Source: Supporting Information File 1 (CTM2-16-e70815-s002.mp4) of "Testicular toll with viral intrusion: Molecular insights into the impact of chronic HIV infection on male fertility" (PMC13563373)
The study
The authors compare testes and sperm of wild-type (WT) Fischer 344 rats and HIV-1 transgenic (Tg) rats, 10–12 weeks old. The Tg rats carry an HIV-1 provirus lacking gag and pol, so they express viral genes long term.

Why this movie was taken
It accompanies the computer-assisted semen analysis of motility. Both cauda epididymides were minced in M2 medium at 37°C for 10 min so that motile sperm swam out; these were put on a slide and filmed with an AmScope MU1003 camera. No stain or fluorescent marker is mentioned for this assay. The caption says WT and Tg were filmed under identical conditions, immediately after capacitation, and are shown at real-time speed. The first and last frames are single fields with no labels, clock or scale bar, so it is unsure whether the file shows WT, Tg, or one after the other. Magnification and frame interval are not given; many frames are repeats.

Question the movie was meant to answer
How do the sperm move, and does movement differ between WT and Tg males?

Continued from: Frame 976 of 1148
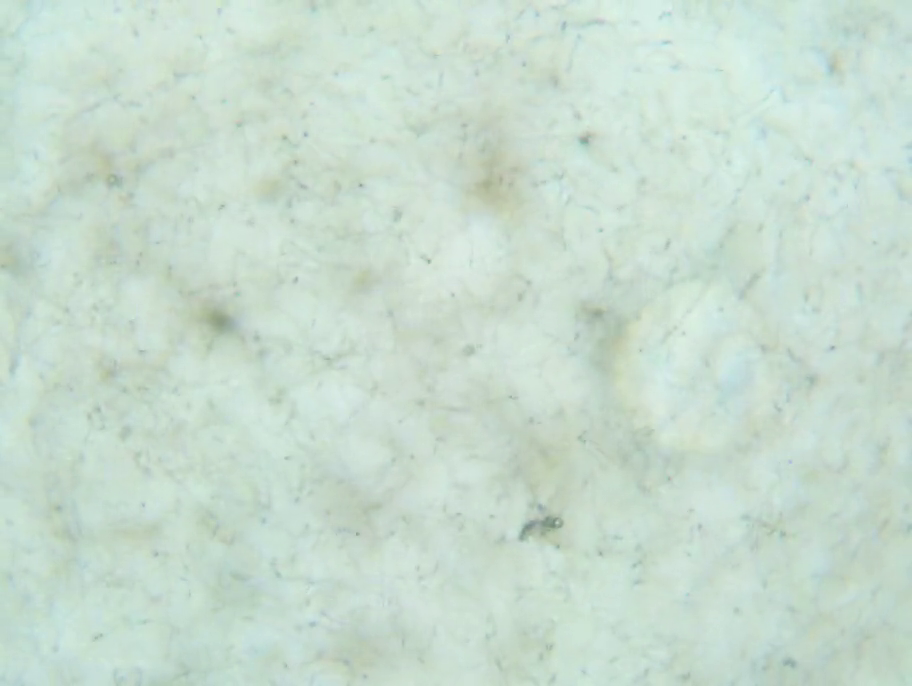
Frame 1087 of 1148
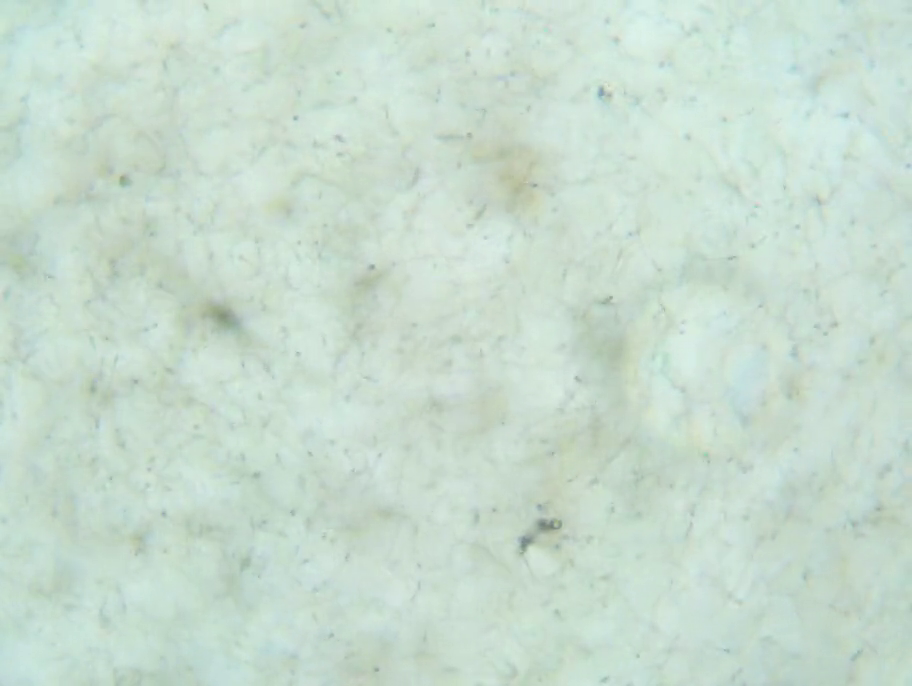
The free sperm are still swimming under flagellar power, with heads and tails rearranged at every moment sampled, in all directions and without clear thinning. Many tails look softer at the end, but the round body on the left has also changed from ring to dark disc, so a depth or focus shift is likelier than failing ATP supply.

The central knot largely stops creeping. Its attached ring stays almost in place while the dark mass beside it tilts from nearly flat to oblique, flattens, then shortens and opens into lobes. The ring end may now be caught on the glass while trapped tails turn the rest, though passing swimmers could do this too.

A small clump above the pale disc is carried steadily away from it, changing outline and ending with a bright centre, while the left clump hardly moves. A haze between the two darkens and partly resolves, probably by changing depth. Steady but unequal shifts like these fit a slow current that differs with place or depth, with stirring by swimmers possible; beat pattern and genotype remain unresolved.

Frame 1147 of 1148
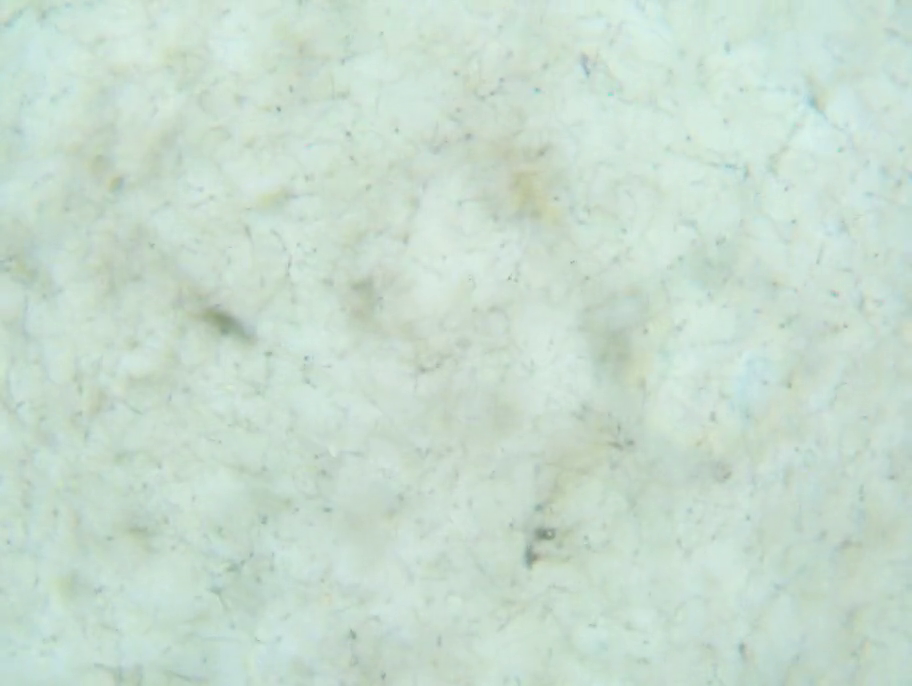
The free sperm are still swimming under flagellar power as the movie closes, with heads and tails rearranged at every moment sampled and no clear thinning. The heads that can be followed briefly still travel about as far per frame as at the start. The pale disc's rim and the round body on the left have blurred, so I would not read the softer tails as failing ATP supply.

The central knot's ring shifts only slightly, while the dark arm beside it bends into an arch, shortens and ends steeper. Its pivoting about the ring supports an anchored end turned by trapped tails, or by passing swimmers. The small clump above the pale disc opens into splayed filaments, then narrows to a strand, so it is probably a few joined sperm around a droplet or bubble. Filaments radiating from a dark point beyond it may be another such group coming into focus.

Overall, the movie shows sustained motility with some sperm apparently held in clumps. With no marked genotype and only short paths that can be followed, it cannot by itself show whether HIV-1 transgene expression changes swimming.

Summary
Rat sperm swim by dynein sliding axonemal microtubules to bend the flagellum, using ATP from midpiece respiration and tail glycolysis. From other work, dilution of quiescent cauda sperm switches this beating on [PMC6930163]. Here, dense sperm from minced caudae are already spread in all directions at frame 1. Through frame 1147, free heads and tails keep moving, losing most of their arrangement within about 30 frames, while clumps creep slowly and a few dark points stay fixed. Bulk flow cannot explain that contrast, so many cells are motile. The number of in-focus dark spots stays near 300 per frame, and briefly followed heads travel about as far late as early, so I see no run-down. Changes in tail sharpness come with changes in the round bodies, so they report depth or focus better than energy failure.

A central knot, probably sperm tethered to one another or to debris, opens as a star at frame 250, compacts by 550, and forks by 883. It creeps over a stuck point and leaves it in place by 976, then largely stops by 1087. By 1147 its dark arm has pivoted about an attached ring.

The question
The movie answers this partly for how sperm move, and not by itself for WT versus Tg. It shows sustained motility without a shared heading. Heads can be followed only for tens of frames; some of these paths run forward and others stay nearly in place. Crowding biases them toward slow cells, so percent motile, true speed and hyperactivation stay unmeasured. The whole picture darkens abruptly near frame 252, but the knot and the stuck points are the same on both sides, so this is one field, hence probably one sample.

The paper's companion movie (s003), also unlabelled, looks different: about 77 dark points stay fixed throughout, against about 10 here. Sites that are dark more than half the time hold about 17% of the dark signal there and under 1% here. If the two files are the two genotypes, the companion male has many more immotile or stuck sperm. But cell density, lighting and probably focal depth also differ, and nothing in the pictures says which is Tg. Labelled, matched movies with tracking are needed.

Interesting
1. Sperm seem to be held in clumps. The knot's filaments splay and regroup (frames 250, 550, 883), and another radiating group appears above the pale disc near 1147. This could mean head-to-head agglutination, or trapping on mucus or epithelial debris. I am moderately sure sperm are trapped, but unsure of the cause or of any increase over time. Test: DNA and acrosome staining, high-speed imaging, and clump counts over time in both genotypes.

2. The clumps drift steadily but unequally. Up to about frame 780 many share one general direction, then the knot and the upper clumps part ways. A slow current that varies with depth and place explains this best; stirring by swimmers may add to it. Simulated dense sperm suspensions can show large-scale, turbulence-like motion [PMC5908526]. Moderate confidence. Test: track inert beads at several depths, with sperm diluted or reversibly immobilised.

3. A refractile ring travels with the knot (from about frame 781 to 1147). It could be a shed cytoplasmic droplet, which would bear on epididymal maturation, or simply a bubble or oil. Low confidence. Test: phase-contrast imaging with membrane and lipid dyes, and droplet-retention counts in WT and Tg.

